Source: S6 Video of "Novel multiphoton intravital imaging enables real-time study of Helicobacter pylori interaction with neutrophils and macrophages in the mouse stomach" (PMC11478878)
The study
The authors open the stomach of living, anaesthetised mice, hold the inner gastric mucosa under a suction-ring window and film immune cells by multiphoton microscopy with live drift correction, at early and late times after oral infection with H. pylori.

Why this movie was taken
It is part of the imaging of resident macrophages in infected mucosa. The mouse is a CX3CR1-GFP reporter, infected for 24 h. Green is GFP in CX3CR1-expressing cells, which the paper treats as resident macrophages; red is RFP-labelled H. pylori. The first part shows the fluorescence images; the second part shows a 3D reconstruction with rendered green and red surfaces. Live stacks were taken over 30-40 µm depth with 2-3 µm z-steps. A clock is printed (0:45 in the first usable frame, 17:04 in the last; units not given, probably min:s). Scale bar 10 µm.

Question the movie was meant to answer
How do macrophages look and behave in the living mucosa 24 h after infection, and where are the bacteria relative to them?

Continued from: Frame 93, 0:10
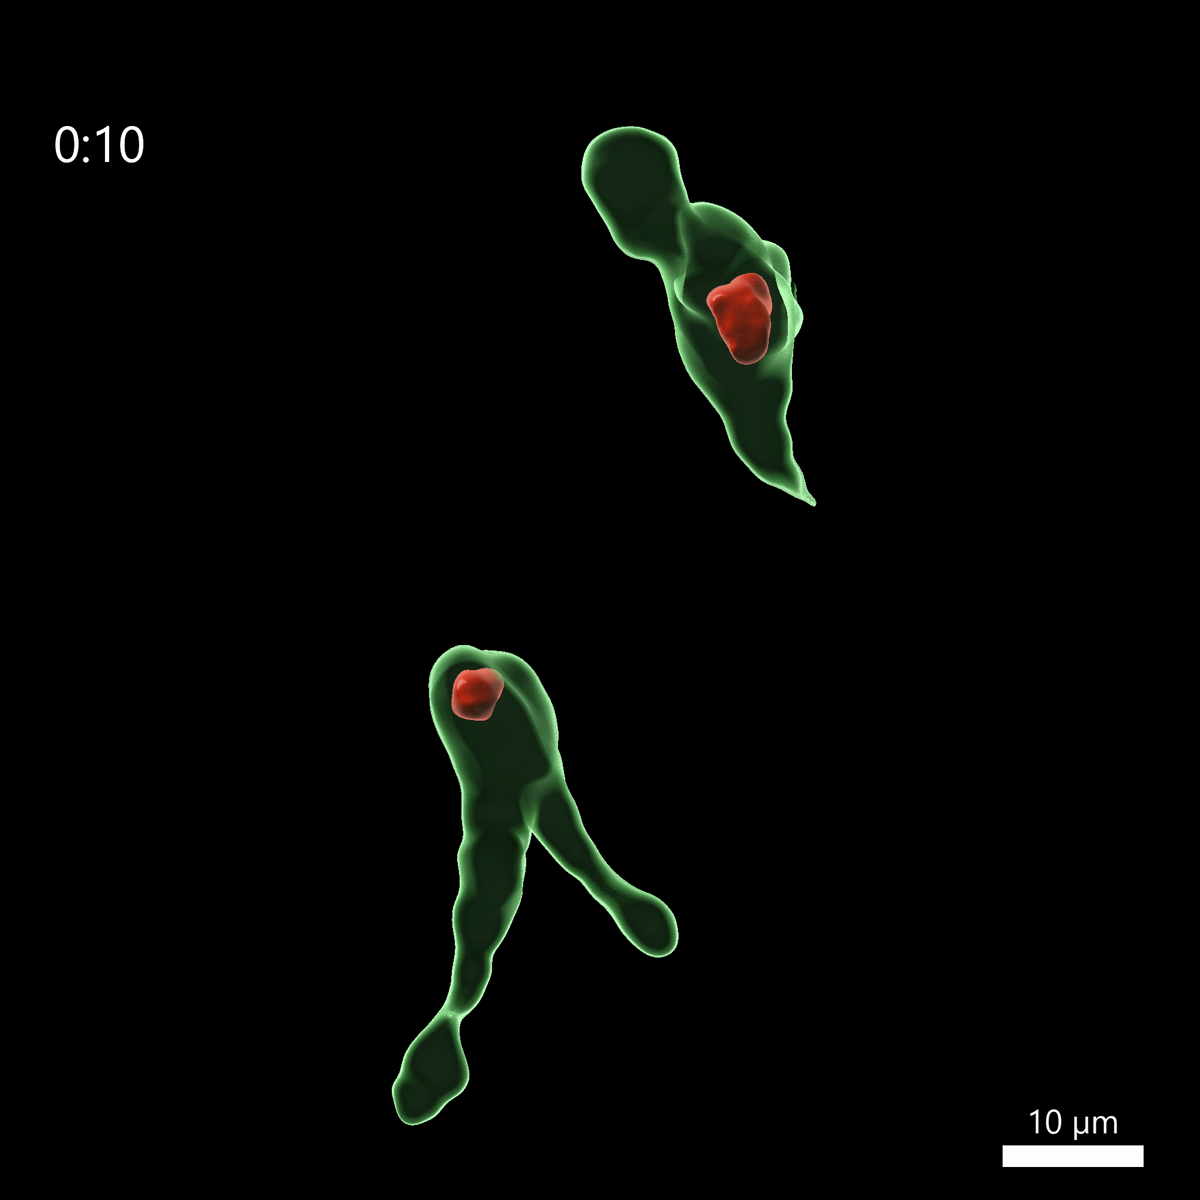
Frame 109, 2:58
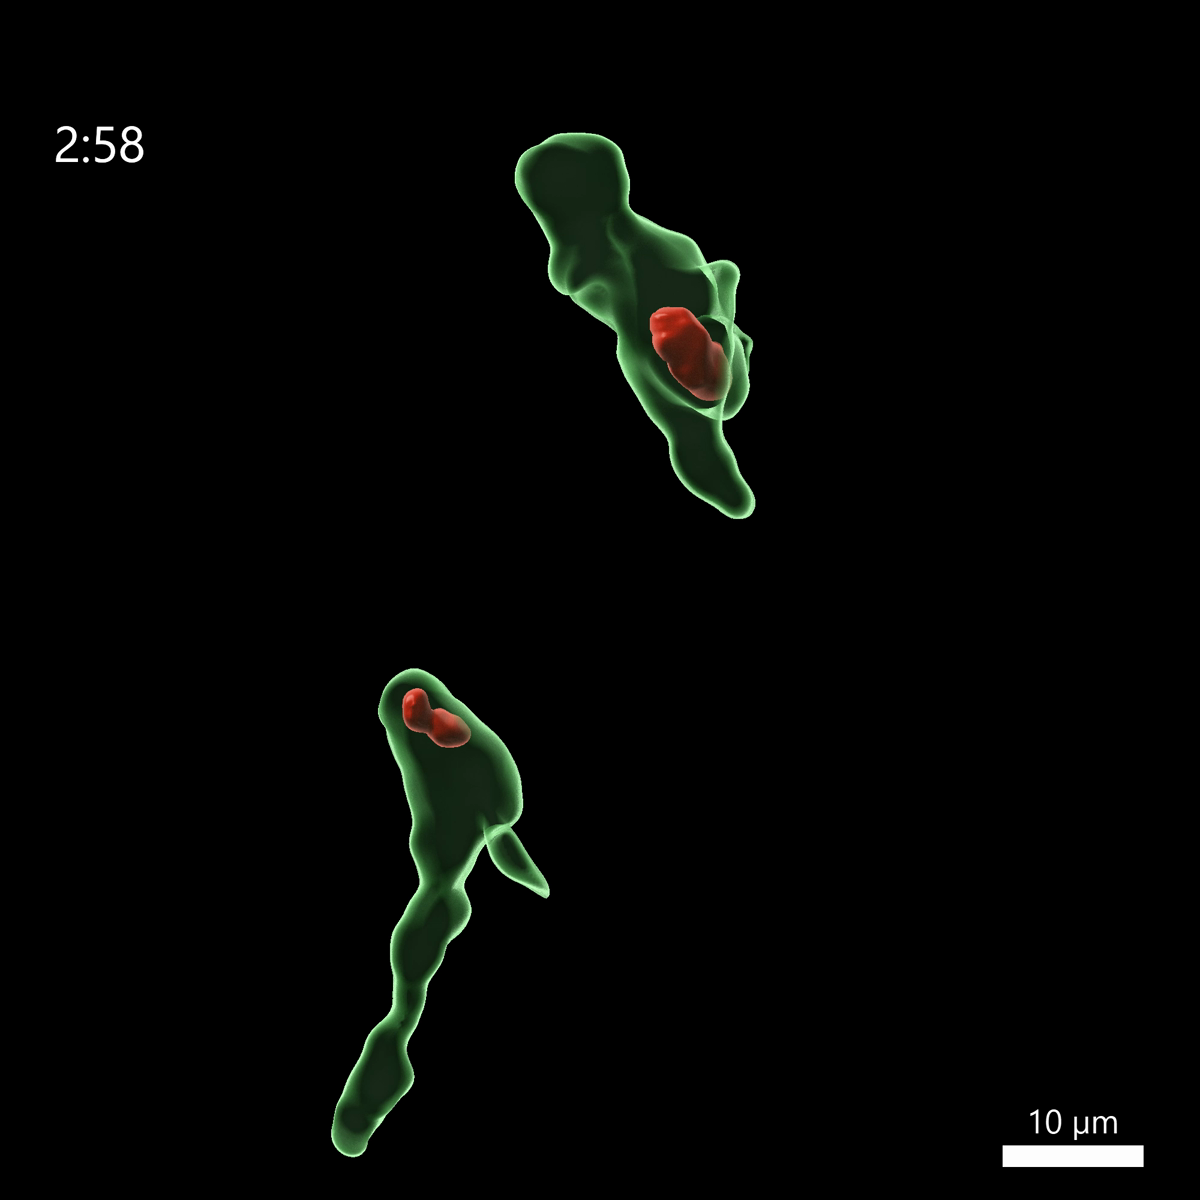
Both macrophages carry their RFP-positive contents with them as the tissue shifts, which strengthens the case for internalised or firmly attached material. These are the same first three minutes in 3D: both cells end about 4 µm away in nearly the same direction, and neither RFP surface separates from its cell.

The upper macrophage's RFP surface stays in the same part of the body, beside folds on its flank. Those folds could be ruffles or the wall of a GFP-poor phagosome, but may also be modelling artefacts. In the two-pronged cell, a single RFP surface becomes two joined lobes by 2:26 and remains so at 2:58, each about 2–3 µm long. They might be neighbouring bacteria or separating phagosomes, although a small intensity change could also split the surface.

That cell's short arm loses its bulb by 1:34 and stays about half its starting length. Retraction is doubtful, because the fluorescence images kept this arm over the same minutes; its dim end probably fell below the surface threshold.

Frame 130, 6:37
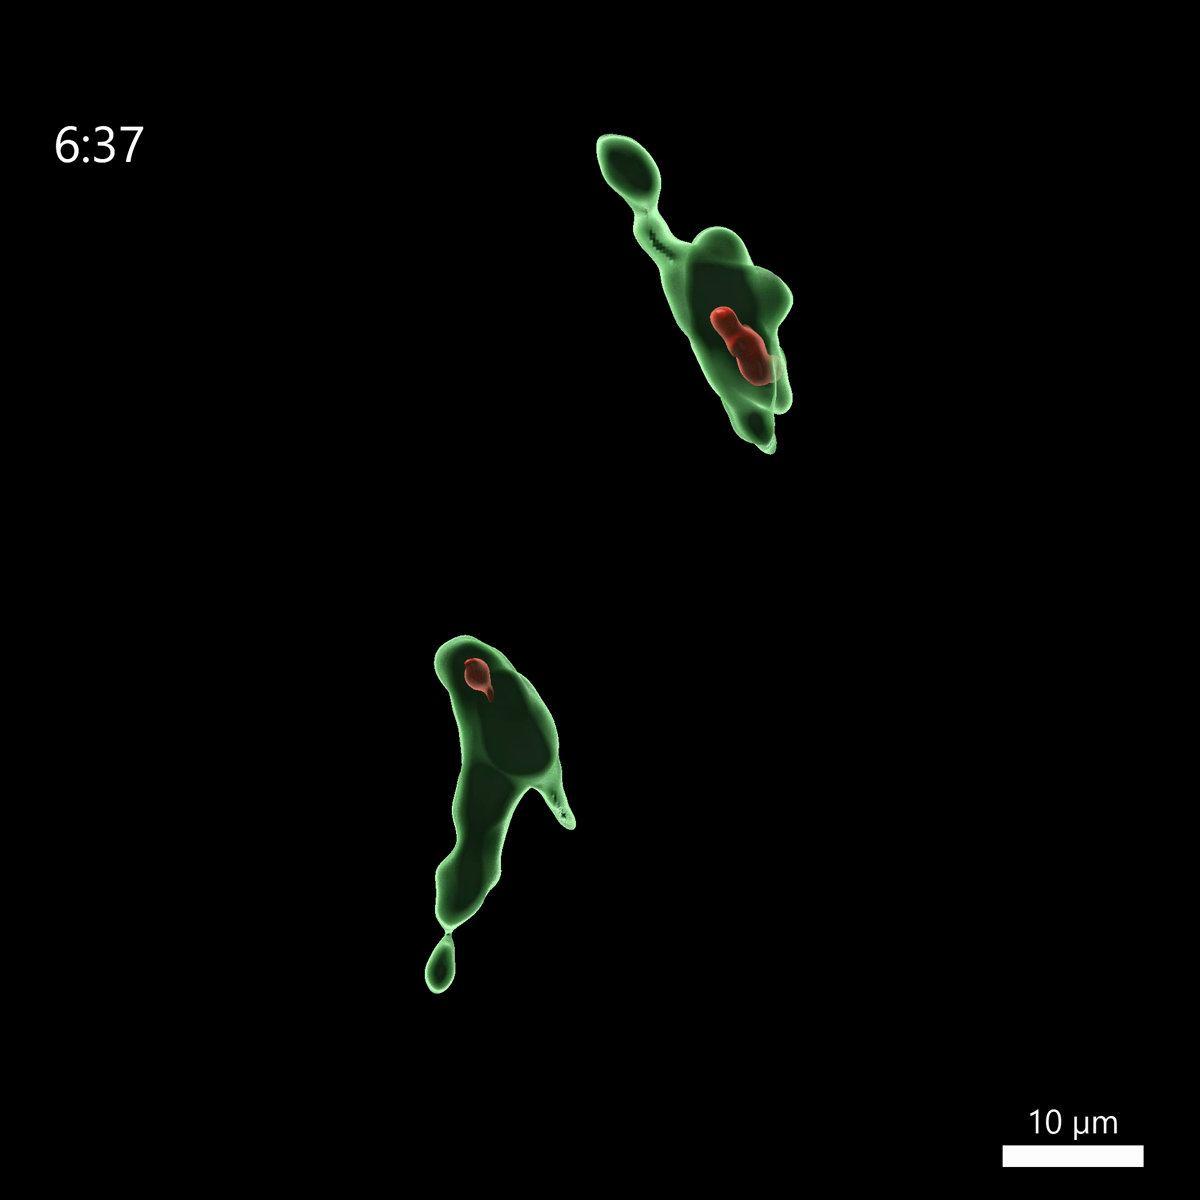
The macrophages still hold their RFP-positive material, and the apparent thinning of both cells at 6:37 is probably loss of signal rather than retraction. In one image update the two-pronged cell's long arm loses roughly 8 µm and pinches to a bead, the upper macrophage's extension narrows to a bulb on a thin neck, and both RFP surfaces shrink. In the fluorescence images, GFP dimmed across cells at this same time, the RFP-channel signal in both cells dropped with it, and both recovered by 7:12, which fits tissue leaving the imaged depth.

The short arm regains its bulb and stretches to about 15 µm at 4:11, then is short again at the next image, 4:52. Fluorescence showed its faint middle filling in at 4:10, so the model probably truncates a continuous arm.

The two RFP lobes in that cell merge by 3:39, separate again by 5:24–5:55, and appear as one small remnant at 6:37. This weakens my suggestion of separating phagosomes. Both contents move about 4 µm with their cells, still fitting internalised or attached material.

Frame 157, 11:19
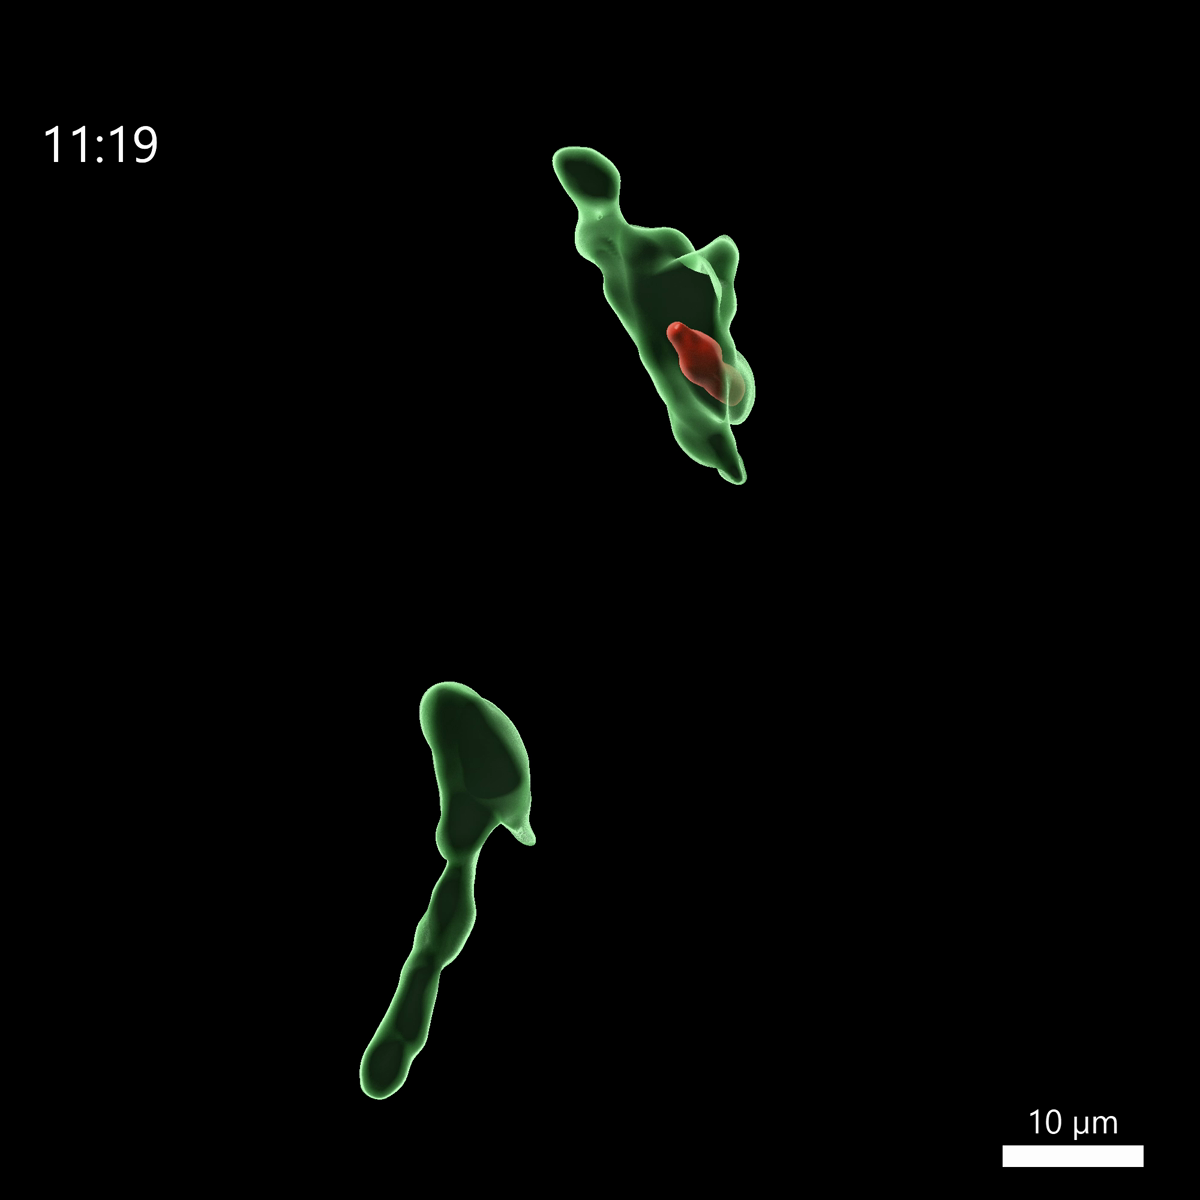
Both macrophages stay in place and recover their shapes, which supports the thinning at 6:37 being signal loss and not retraction. The two-pronged cell regains its long arm by 7:08. At 10:37 it is reduced to a body about 13 µm long with short stubs, while the upper macrophage loses its extension. By 11:19 both the extension and a long arm of about 17 µm are back. Losing and rebuilding such processes within about a minute is unlikely; tissue moving through the imaged depth fits better.

The RFP-positive contents seem to part ways. The upper macrophage keeps its RFP surface, about 7–10 µm long, partly beneath a GFP-positive fold, still fitting internalised or attached material. The two-pronged cell's RFP surface vanishes at 8:21, returns at 8:53, is small at 9:35 and is absent from 10:06 to 11:19. Material cleared from a phagosome would not reappear half a minute later in the same place, so the signal is probably hovering around the surface threshold. The fluorescence agrees: RFP-channel signal remains in that cell body at 8:20 and 11:11, fading about as fast as its GFP. Clearance is not shown.

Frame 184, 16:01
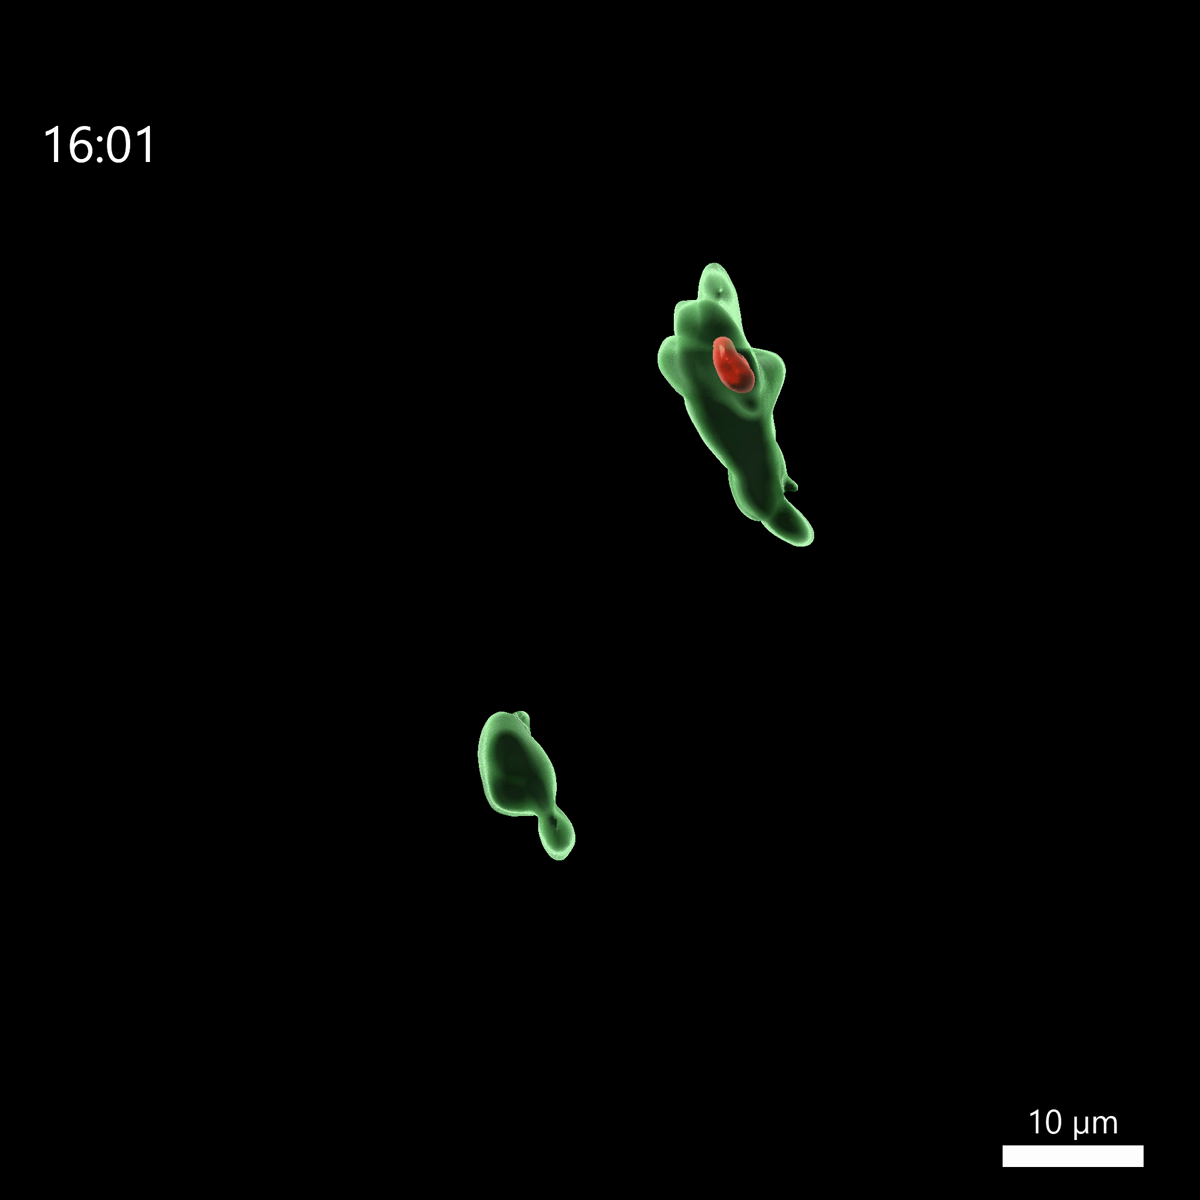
The macrophages still hold their places and shift together by a few µm, but much of each cell's branching drops out of the model. The two-pronged cell's long arm shortens at 12:22, is back at 13:03 on a neck pinched almost through, is a separate strand from 13:35 to 14:48, and is gone at 15:19 and 16:01. A living process is unlikely to be severed and keep its place, so its neck has probably fallen below the surface threshold; fluorescence showed the arm, faint but continuous, at 15:21 and 15:55. The upper macrophage's extension is absent or only a short tip from 13:03. Fluorescence still showed it faintly then, so dimming or depth drift is likelier than full retraction, though partial withdrawal remains possible.

The upper macrophage keeps its RFP surface, which changes shape and sits alternately about 9 to 14 µm from the cell's lower tip. That back-and-forth fits tissue movement through the imaged depth, not directed phagosome transport. The other cell's RFP surface stays absent throughout, but in fluorescence weak RFP-channel spots persist in its body and fade along with its GFP, so lost signal, not clearance, is the simpler explanation.

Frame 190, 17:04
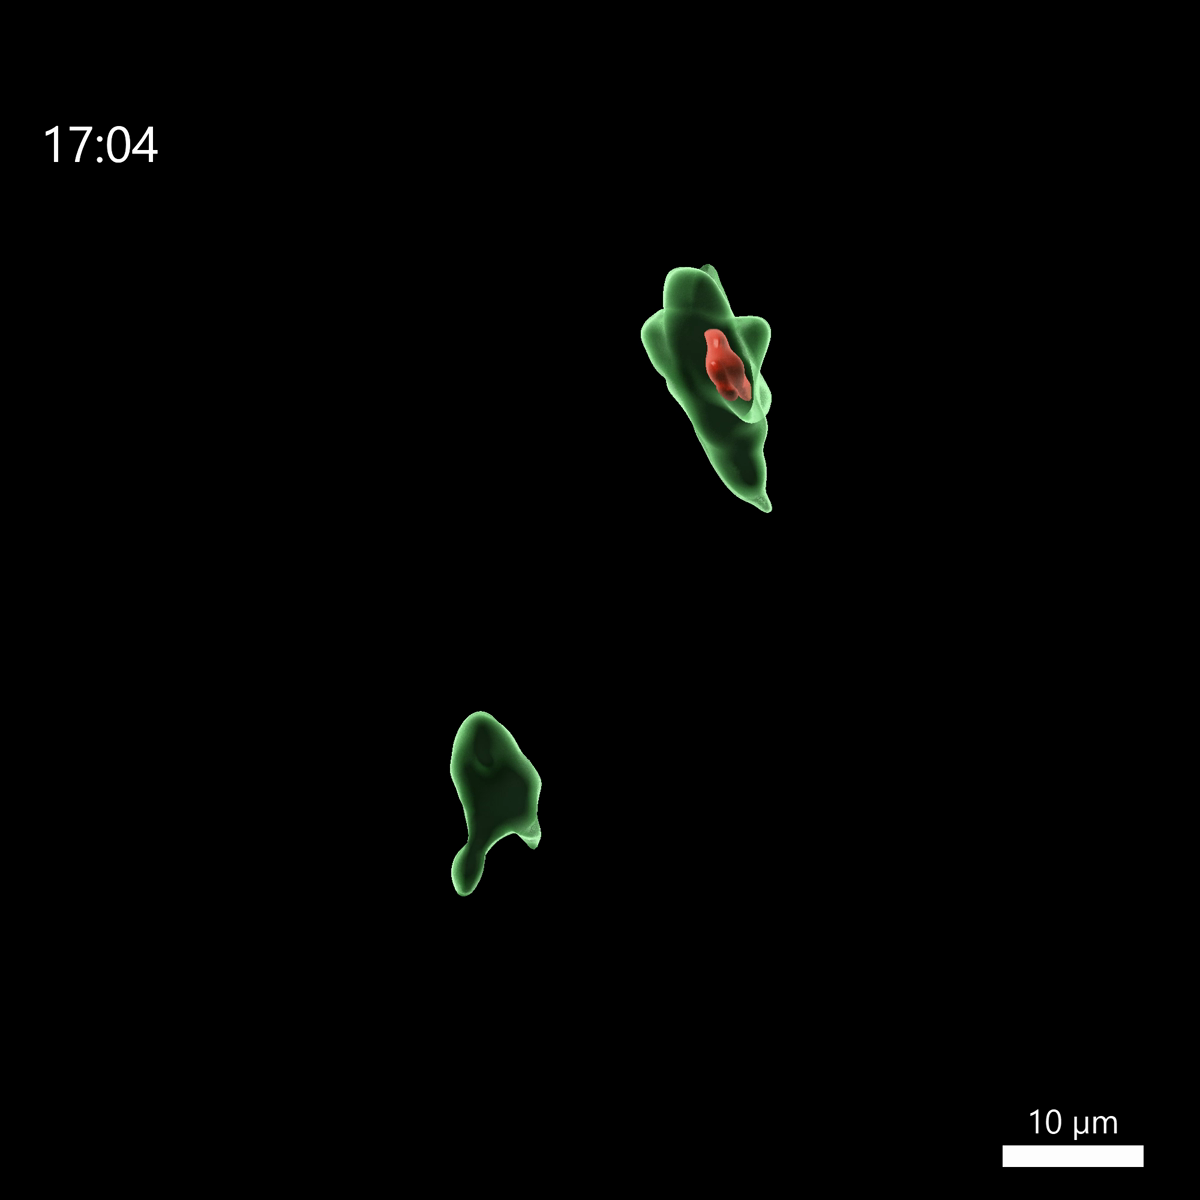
The macrophages end as they began, resident and anchored, and the two-pronged cell's long arm proves still to be there. It was missing from the model at 16:01, but at 16:32 it returns as a beaded strand about 17–18 µm long, separated from the body by a gap of roughly 2 µm, and the matching fluorescence image shows a continuous arm. At 17:04 only a bulbous stub remains. Regrowth and loss on this scale within about a minute are unlikely. Both cells also shift together by about 4 µm and then about 2 µm back, which fits tissue moving through the imaged depth.

The upper macrophage shortens from about 21 to 15 µm and partly recovers, while its RFP surface stays within the same body region. This still favours internalised or firmly attached material, with autofluorescence not excluded.

The two-pronged cell's RFP surface stays absent even when its GFP-positive arm returns. That is not clearance: at 16:30 fluorescence still shows RFP-channel spots in its body, in about the same proportion to GFP as at 0:00. The upper cell's signal simply started brighter, so its surface outlasts the dimming. Over the whole recording, neither uptake nor clearance is directly shown.

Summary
Macrophages in the gastric lamina propria can survey tissue without migrating, using processes to sample their surroundings and phagosomes to digest microbes. Here, 24 h after infection, the CX3CR1-GFP cells stayed resident and branched for 17 minutes. They lay around an unlabelled space, probably a gland or pit (0:45). Their bodies moved together by about 2–4 µm in many of the 34 s updates, with spacing largely kept, so breathing, gut contraction or residual drift moved them. Branches faded and returned in several cells at once (6:38–7:12, 9:29–11:11), and some cells brightened while others dimmed, which fits tissue passing through the imaged depth better than coordinated retraction; slow probing was not excluded. RFP-channel signal already overlapped several macrophage bodies at the start and moved with them. In 3D, one cell kept its RFP surface to 17:04; the other's flickered off at 8:21, returned at 8:53 and was gone from 10:06, although its fluorescence signal persisted. A separate RFP cluster remained about 5–8 µm from its nearest macrophage for most of the fluorescence sequence, without visible engulfment.

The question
The movie answers this partly. Appearance and location are clear: the macrophages are elongated, with processes up to about 20 µm, and do not migrate (0:45, 4:10, 9:29). Active probing is unresolved, because depth changes also alter their outlines. RFP-positive objects occur in two settings: a few lie outside macrophages (0:45, 4:10, 9:29), and other signal overlaps or appears inside them. The 3D views at 0:10 and 17:04 support internal material in the upper macrophage, but one viewing angle cannot prove full enclosure, and autofluorescent lysosomes remain a serious alternative. In the authors' uninfected CX3CR1-GFP movie (S2), about half of the GFP-positive objects also carry bright red-channel signal, although a Ly6G-PE antibody there shares that channel. In brain macrophages, lysosomal autofluorescence can be mistaken for engulfed material (PMC10624656). Neither capture nor killing of bacteria is shown. The model covers only two cells, so it says nothing about how common uptake is.

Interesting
1. The macrophages flanking the RFP cluster never visibly engaged it. Contact can be seen by this method: in the authors' S5 movie, at the same stage of infection but higher magnification, a macrophage's thin extension reaches RFP objects. Here a barrier such as epithelium or mucus may separate them, or the cluster may be debris or autofluorescent material. The lack of visible capture is fairly certain; the cause is not. Labelling epithelium and mucus, or placing fluorescent beads on either side of the epithelium, would test it.

2. The two macrophages' RFP surfaces differed in persistence, but probably not in fate. In fluorescence, both cells' RFP-channel signal fell to roughly a third by 16:30, in step with their GFP, and the two-pronged cell's was weaker from the start, so the surface threshold explains the difference. Dispersal or degradation is not needed. Raw z-stack intensities, uninfected or RFP-negative controls, LAMP1 staining and bacterial-viability reporters would help.

3. The two-pronged cell's short arm carried one RFP-overlapping spot near its base and one at its bulb-like tip (0:00, 4:44, 10:03, 14:13). They stayed roughly 9–11 µm apart in these images, so no transport along the arm is seen. They could be vesicles held in a sampling process, or autofluorescent lysosomes; confidence is low. Faster, finer z-stacks with a membrane marker, a stable tissue reference and spectral unmixing could identify them.

